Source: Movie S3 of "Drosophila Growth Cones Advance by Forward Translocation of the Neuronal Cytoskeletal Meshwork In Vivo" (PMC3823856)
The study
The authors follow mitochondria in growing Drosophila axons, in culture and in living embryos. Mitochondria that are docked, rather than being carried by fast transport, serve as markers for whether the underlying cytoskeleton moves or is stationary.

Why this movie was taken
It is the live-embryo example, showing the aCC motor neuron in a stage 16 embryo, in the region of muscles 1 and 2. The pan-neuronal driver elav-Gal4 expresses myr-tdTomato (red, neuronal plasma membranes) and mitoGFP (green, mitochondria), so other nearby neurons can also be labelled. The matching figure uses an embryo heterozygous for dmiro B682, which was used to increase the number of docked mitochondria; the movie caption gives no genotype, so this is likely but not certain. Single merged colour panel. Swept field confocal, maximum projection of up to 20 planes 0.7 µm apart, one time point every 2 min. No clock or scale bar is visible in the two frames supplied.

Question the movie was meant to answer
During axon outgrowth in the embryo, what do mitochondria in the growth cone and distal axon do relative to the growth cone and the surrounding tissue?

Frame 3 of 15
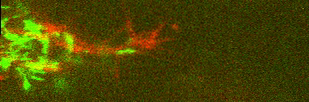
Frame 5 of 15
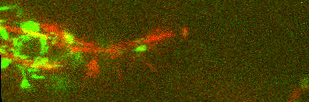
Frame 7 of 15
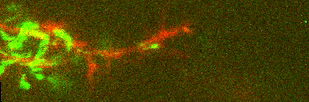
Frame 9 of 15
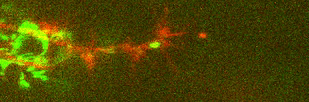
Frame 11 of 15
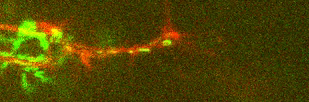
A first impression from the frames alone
The leading mitochondrion advances in similar-sized steps about every three time points. The mitochondrion advances clearly between frames 3 and 4, 6 and 7, and 9 and 10, then over frames 12 to 14. Between these moves it nearly stops (frames 4-6, 7-9, 10-12 and 14-15). The steps are alike in size, roughly a third of a nearby cell body's width, and recur about every 6 min; the last is spread over two intervals. The notes call the motion stepwise but do not describe a rhythm. I infer that adhesion and tension may build up and then yield in cycles, moving the cytoskeleton in jerks. Four steps sampled every 2 min cannot establish a period, and motor-driven runs or registration errors could look similar.

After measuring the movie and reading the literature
Mitochondrion advances in steps; rhythm not established
In one fly embryo, one mitochondrion at the base of a growing nerve tip moved forward in four jumps of about 2 micrometres with near-stops between them, largely together with the nerve tip, but four jumps in one cell cannot show a rhythm, the clock is uncertain by a factor of two, and the cause was not tested.

Missing first: no second embryo movie, no faster imaging and no marker of microtubules or tension is available, so neither a rhythm nor its cause can be settled. Everything below concerns 1 mitochondrion in 1 axon.

The steps are real. The centroid jumps 12.0, 12.2 and 10.3 pixels between frames 3-4, 6-7 and 9-10, then about 13 pixels over frames 12-14, and moves about 0-3 pixels in the intervals between. On the figure's scale bar each step is about 2 µm. Cell bodies do not jump with it, and the image does not change more on step intervals, so registration slips or missing time points are poor explanations.

The rhythm is weak. A three-frame period chosen after looking gives p=0.003; letting the period float gives 0.014 to 0.05, and using only the first 11 intervals 0.04 to 0.10. The first reader left out an advance at frames 2-3, and the last step is blurred by elongation and a crowding neighbour. The clock is also in doubt: figure panels labelled every 2 min match every second movie frame by eye, implying 1 min per frame against the stated 2 min.

What moves? Mostly the growth cone with its contents. Displacements of mitochondrion and growth-cone body correlate without lag (r=0.65, p=0.001 by image matching; 0.23 with a peak measure that fails in the last interval). Two of three sharp steps are clearly shared; the first is not, 12 pixels against 3. A second mitochondrion behind advances about 5 and 3 pixels while the leader rests at frames 10-12, which does not look like the whole meshwork yielding at once. One of two growth-cone measures has a weak three-frame component (p=0.036), the other none. I favour irregular stop-and-advance with some catch-up; short motor runs remain a serious rival.

In vitro, two leading tracks in S1 show no three-frame period, although synthetic staircases added to that movie are recovered. It is a slower preparation, so this is weak evidence.

The source paper reports brief growth-cone pauses and joint advance, and its Figure 3 shows one pause of this mitochondrion, but no step sizes or rhythm. The nearest other report is episodic repositioning of growth-cone mitochondria in zebrafish (PMC6751374). What remains new is a measured staircase in one organelle: an ordinary kind of motion. Its regularity would need further aCC axons filmed every few seconds.

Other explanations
1. Short motor-driven runs between docked periods, about 18%. For: 1 of 3 sharp steps (3>4) is mostly relative to the growth cone; 2 µm in 1-2 min implies at least about 60-120 µm/h, around the paper's <100 µm/h docked cut-off. Against: 2 of 3 sharp steps and the overall displacement pattern are shared with the membrane. Speed within an interval is unsampled.

2. Regular adhesion-tension yielding that jerks the cytoskeleton forward, about 10%. For: similar step sizes, zero-lag correlation with the growth cone, weak 3-frame component in one of two growth-cone measures. Against: a second mitochondrion in the shaft advances about 5 and 3 px over 10>12 while the leader moves about 2 and 0; the period is weak once it is free; no tension, adhesion or microtubule readout.

3. Registration, drift or timing artefact, about 4%. For: the movie seems aligned (dark left borders in early frames; Methods mention Stackreg; last-panel structures sit about 11-14 px further right in the figure by hand reading). Against: checks.

4. Shape change or exchange of mitochondria as sole cause, about 3%. For: frames 12-14 and the inchworm-like 6>8. Against: front and tail both move 10-11 px at 3>4 and 9>10.

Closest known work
NEAREST: PMC3823856 (source; opened): same mitochondrion, forward movement with the growth cone, brief growth-cone pauses. New here: only the measured step sizes and near-stops in 1 mitochondrion, and the doubt over the clock.

PMC6751374 (opened, passages): zebrafish retinal axons in vivo; the main mitochondrial cluster lags while the growth cone extends, then repositions near the leading edge as it rounds up. Same: episodic in vivo movement of growth-cone mitochondria. Differs: species, no regular period, and mitochondria lag during extension, whereas here displacement is mainly shared without lag.

PMC4624864 (opened, passages): rat growth-cone traction in culture; tension appears to vary randomly over short times. No periodic build-up in what I read; faster time scale, no mitochondria.

PMC5544698 (opened, passages): chick and Aplysia bulk microtubule translocation, correlated with docked mitochondria; no match for pause, oscillation or stepwise.

PMC2278142 and PMC11524947: search results only, not opened.

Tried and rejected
Whole-frame registration jumps. Repeated frames or missing time points. Front position of the growth cone: too threshold-dependent, because a red particle merges with the tip at frame 7. Growth-cone red peak: unstable in the last interval, so supplemented by image matching. First S1 peak finder caught the scale bar and frame. First S1 ridge tracker could not follow 12 px jumps, shown by synthetic control, and was repeated with a wider window. Numeric matching of figure panels to frames was not possible because figure files are not in the sandbox; it was done by eye. Searches for rhythmic or saltatory growth-cone advance gave no direct report of a rhythm.

